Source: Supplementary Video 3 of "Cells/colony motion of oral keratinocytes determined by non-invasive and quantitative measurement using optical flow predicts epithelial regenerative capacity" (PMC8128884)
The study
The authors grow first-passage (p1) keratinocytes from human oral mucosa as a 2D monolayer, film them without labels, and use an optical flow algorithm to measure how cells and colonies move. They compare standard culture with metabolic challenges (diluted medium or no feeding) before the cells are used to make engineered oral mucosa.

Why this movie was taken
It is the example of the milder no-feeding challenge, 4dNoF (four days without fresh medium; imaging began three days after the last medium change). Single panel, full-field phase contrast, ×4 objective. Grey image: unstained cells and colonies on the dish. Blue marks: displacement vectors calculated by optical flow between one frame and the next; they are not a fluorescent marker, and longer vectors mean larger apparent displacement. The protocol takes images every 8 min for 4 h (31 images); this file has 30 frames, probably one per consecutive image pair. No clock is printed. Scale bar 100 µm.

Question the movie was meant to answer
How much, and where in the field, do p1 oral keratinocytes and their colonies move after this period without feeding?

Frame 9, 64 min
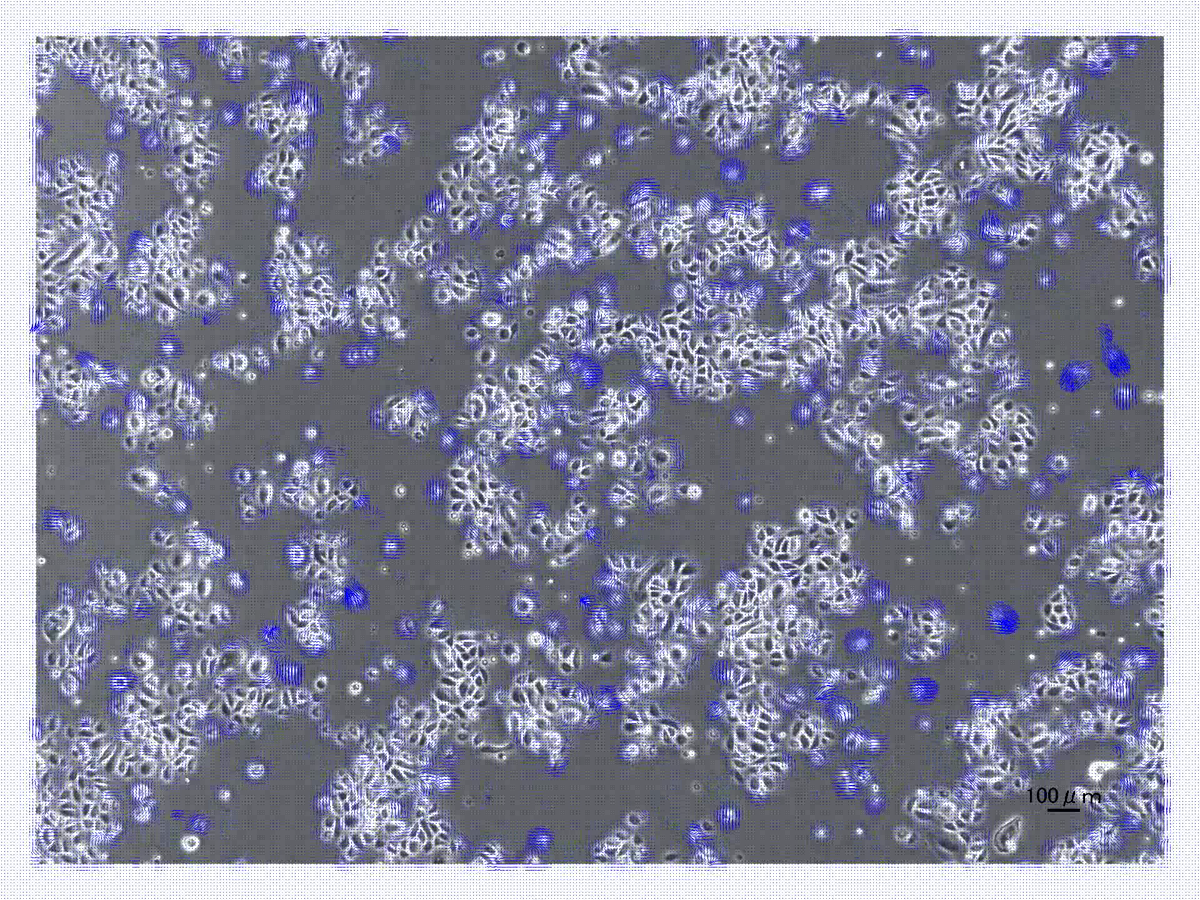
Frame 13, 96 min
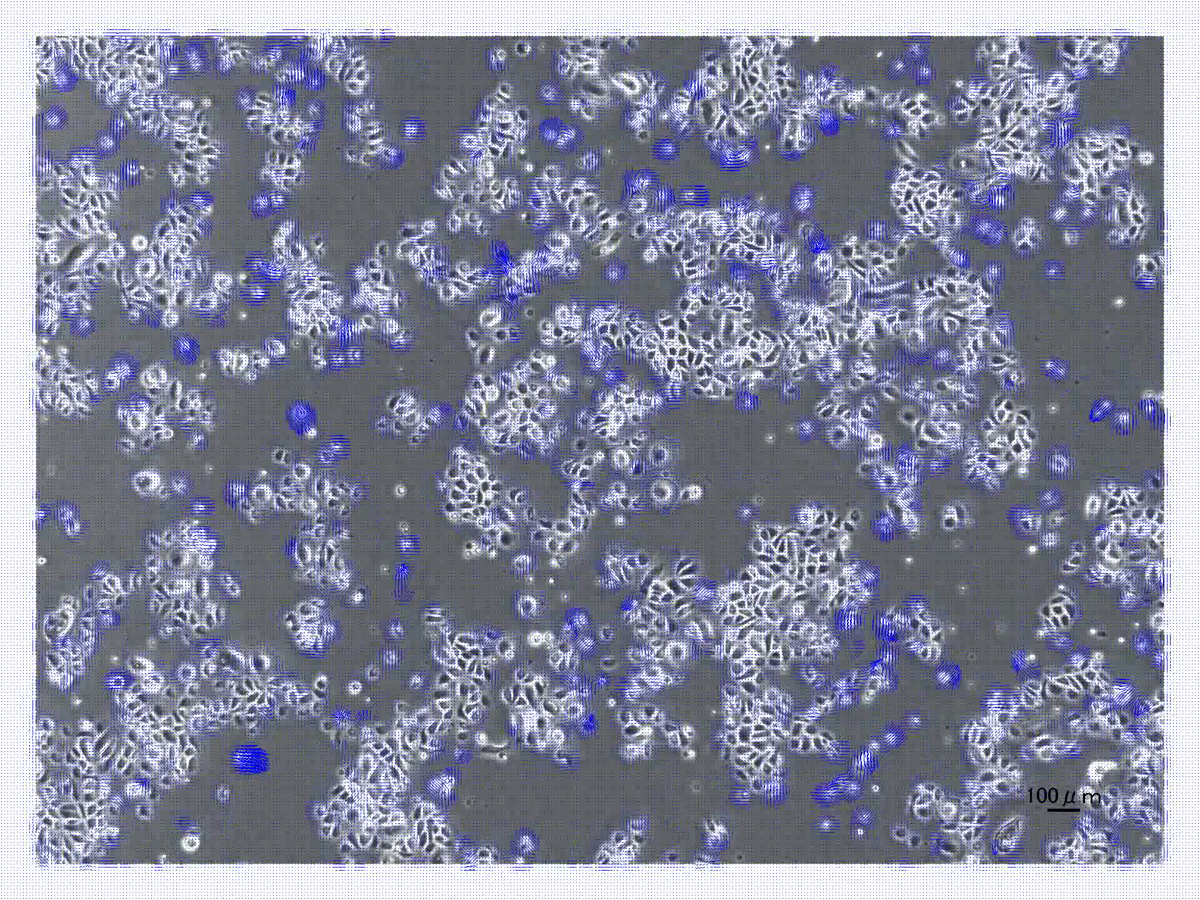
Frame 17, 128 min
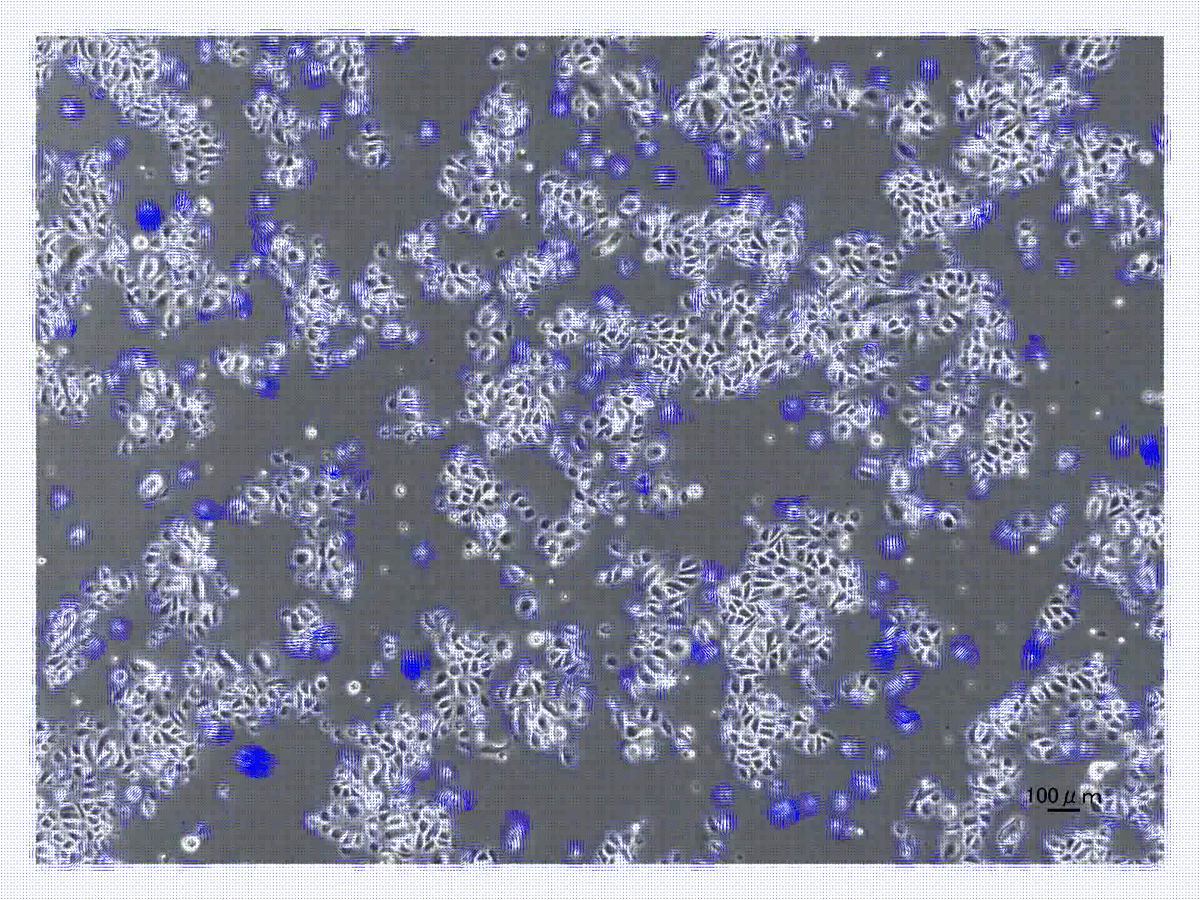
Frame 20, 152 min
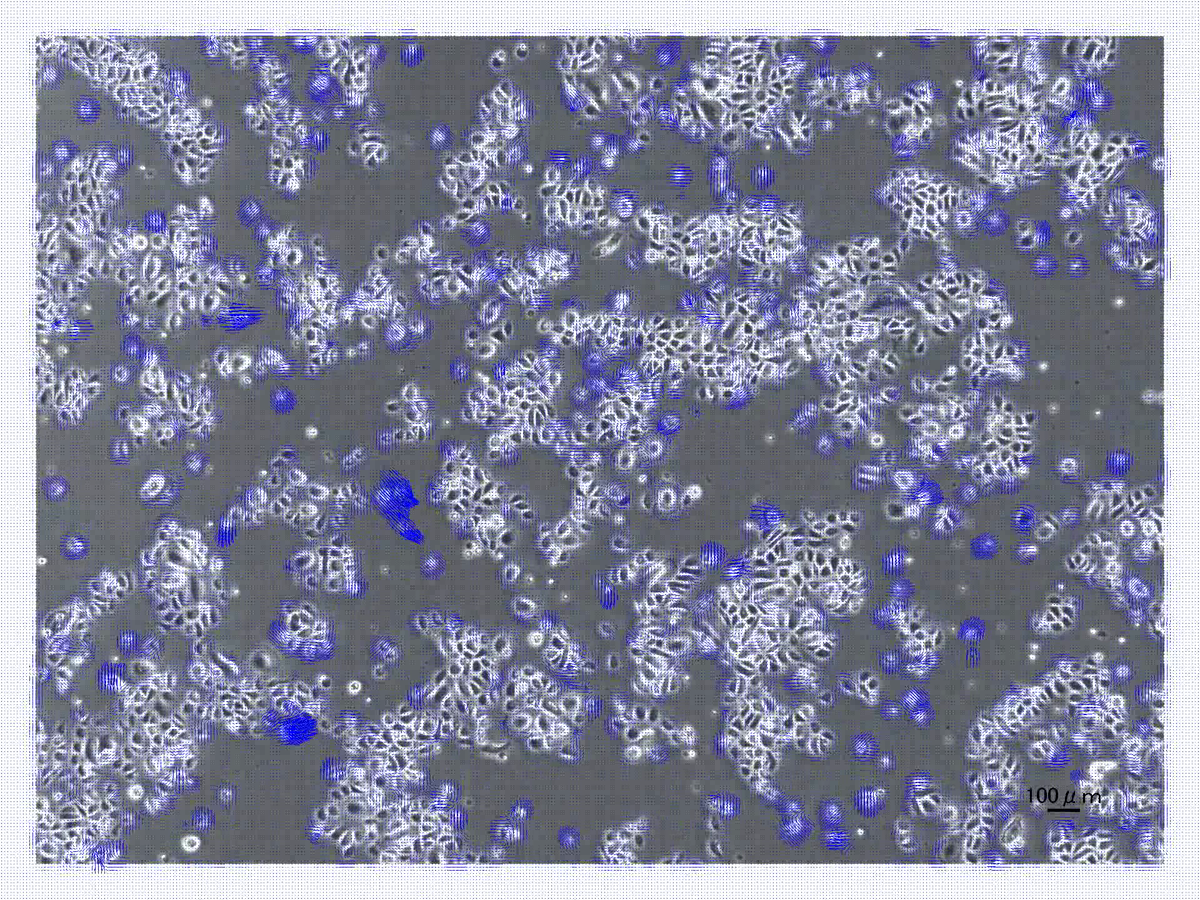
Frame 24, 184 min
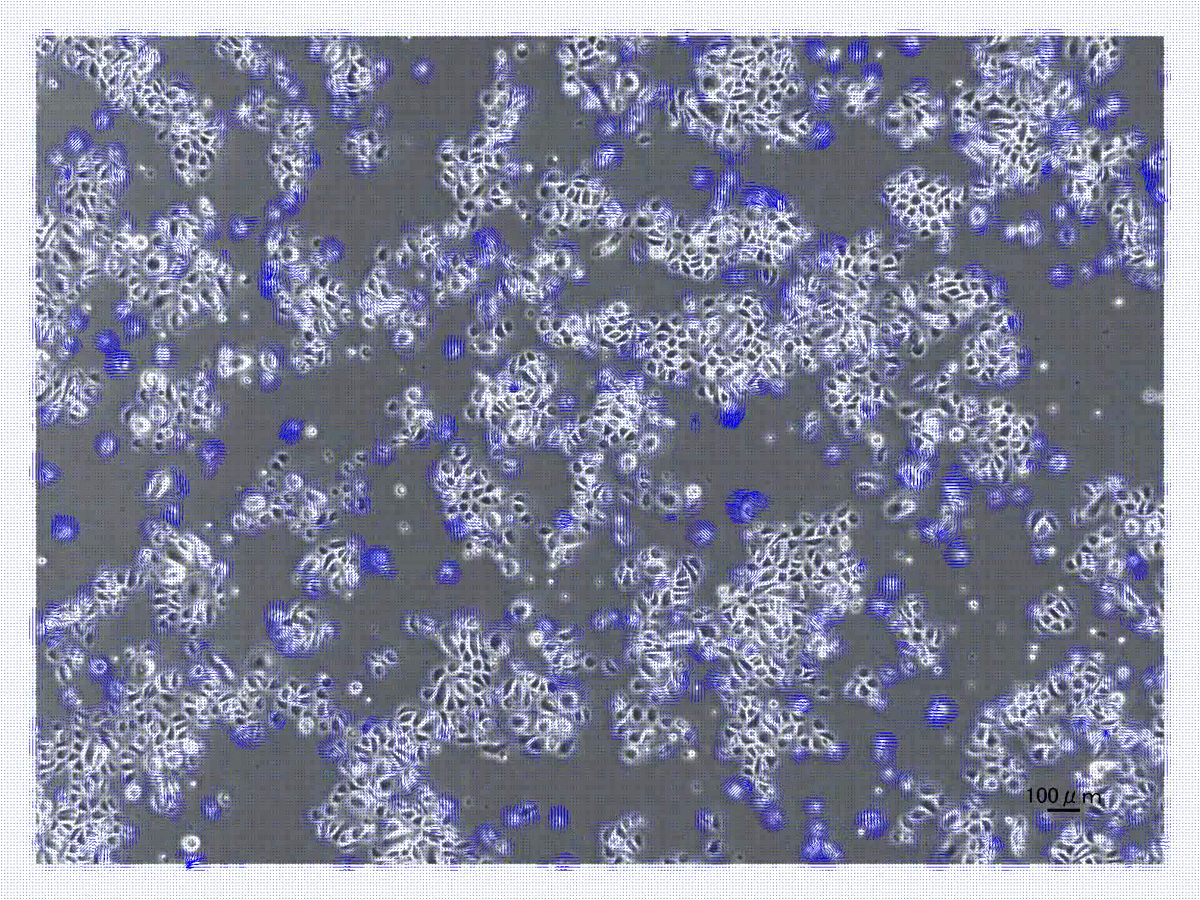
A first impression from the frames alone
A steady, slow migrant seems to stop abruptly and become a small phase-bright round body. Seen: from about 64 to 176 min one lone vector patch advances nearly straight, a little each frame, for roughly 250-300 µm by eye from the scale bar (about 2-3 µm/min). At 184 min a small bright round body with almost no vectors sits where the patch was at 176 min, and it stays there to about 216 min; weak vectors return near it around 224 min. No colony touches it. Inference: the cell may have rounded up in the open (death, loss of adhesion or mitotic entry), or it may have run onto a body already there. If it rounded up, a persistent migrant may fail suddenly instead of slowing gradually, which matters in unfed medium. The notes do not describe this outcome.

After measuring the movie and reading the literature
Crawling cell stops, rounds up, perhaps to divide
One lone mouth-lining cell crawls steadily for about two hours, stops within one 8-minute frame and becomes a small bright ball for about 40 minutes; it most likely rounded up to divide, because matching balls in a normally fed culture split in two, but the movie ends before two daughters can be seen here.

The test that would settle this, seeing two daughters from this cell, cannot be run: the movie ends two frames after the ring opens, and line profiles at frame 30 do not show two lobes. What follows concerns one cell.

Seen. From 64 to 184 min a single keratinocyte crosses open plastic: about 355 µm of path, 325 µm net, straightness 0.92, 2.96 µm/min. At roughly 177 µm/h it is not slow; Figure 3 plots field averages of about 8-36 µm/h for this condition, though those average all cell area. Its steps stay at 16-28 µm per frame, then fall to 0.4-6 µm within one frame. The stopping point is at background level in frames 1-22 and bright from frame 23, so the body is the migrant and not something it ran into. A bright core is already under the vectors at frame 23. The ring keeps its size in frames 24-28, lengthens at frame 29 and shifts 24 µm by frame 30.

Inferred. Using this ring as a template in the raw, vector-free standard-culture movie, 5 of 5 newly formed stationary rings became bilobed and then two cells after about 24-48 min. Removing the limits on duration and end time did not change that, but added one ring, present from the start, that lasted at least 14 frames and did not clearly divide. The closest control, also on open substrate, matches in size, roundness and duration. In the unfed field, one of eight other inspected rings clearly divides, one probably does and six are unresolved. Figure 3's doubling times of about 1.5-3 days mean such cells still proliferate.

Mitotic rounding is therefore the best reading, at about 65%, and would explain an abrupt stop. Against it: the unresolved rings in this field, the long-lived control ring, the final jump being larger than in the matched control, and another body that travels while round. Interphase cells losing adhesion can look alike, so rounding without division keeps about 22%. Death keeps about 11%; area is stable and motion returns, but no dye was used. Cause, and any role of feeding, are untested.

The passages read and Figures 3 and 4 do not report the event. Rounding at mitotic entry is established, and PMC10165398, the nearest paper opened, describes both kinds of rounding. Nothing new remains beyond one more example. The observation is sound; the suggestion that a persistent migrant fails because it is unfed is not supported.

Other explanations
1. Rounding or loss of adhesion without division, then re-spreading or drift: about 22%. For: the 24 µm final move; another round body near (960,665) travels while round in frames 26-29; ring (829,127) loosens and moves off with no resolved daughters; the long-lived control ring; interphase rounding can look like mitotic rounding. Against: stationary within about 6 µm per step for 40 min, elongation at exit, and 5 of 5 newly formed control rings dividing.
2. Death or detachment: about 11%. For: unfed medium. Against: stable area (91-101 px), no fragments or blebs seen at this resolution, motion returns at 224-232 min. Untested: no death dye.
3. The migrant ran onto a body already there: below 1%. Site empty in frames 1-22.
4. Tracking or display artefact, such as stitched cells: about 1-2%. Against: uniform steps, a single patch in every frame, negligible drift. For: vectors hide the cell while it moves.

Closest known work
Nearest opened: PMC10165398 (passages read). Same: adherent cells round up both at mitotic entry and after partial loss of adhesion, with a similar shape path, and can re-spread. Differs: HeLa cells with forced detachment, not a migrating oral keratinocyte. What is left as new: only one more unlabelled example.
Abstract only: PMC9106588, focal-adhesion disassembly at mitotic entry needed for rounding; PMC10104879, most adherent animal cells reduce adhesion and round on entering mitosis; PMC6414815, detecting mitotic cells in phase contrast.
Searched: PMC6904747, PMC10392064 and PMC10935907, on keratinocyte motion or cycling; the passages returned do not report this event.

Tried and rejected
- Two other regions were examined before the described one was matched.
- Bright body as pre-existing debris: rejected. Patch at frames 7-10 as an earlier part of this track: rejected.
- Template counts (main 15.8 per frame, standard 8.4, 7dNoF 16.8): not used as a rate, since weak matches include vector texture and colony cells. This event scored highest of the listed main-movie tracks (0.91).
- Line profiles for two lobes at frame 30: single-peaked, so no support for division.
- First control count excluded long-lived and late rings; repeated without those limits: 8 new candidates, of which 5 are stationary rings that all divide and 3 are bright moving or elongated cells; plus 1 long-lived ring present from the start that ends irregular, without two clear daughters.
- Shape measures for control cell (421,416) were contaminated by neighbours and discarded.

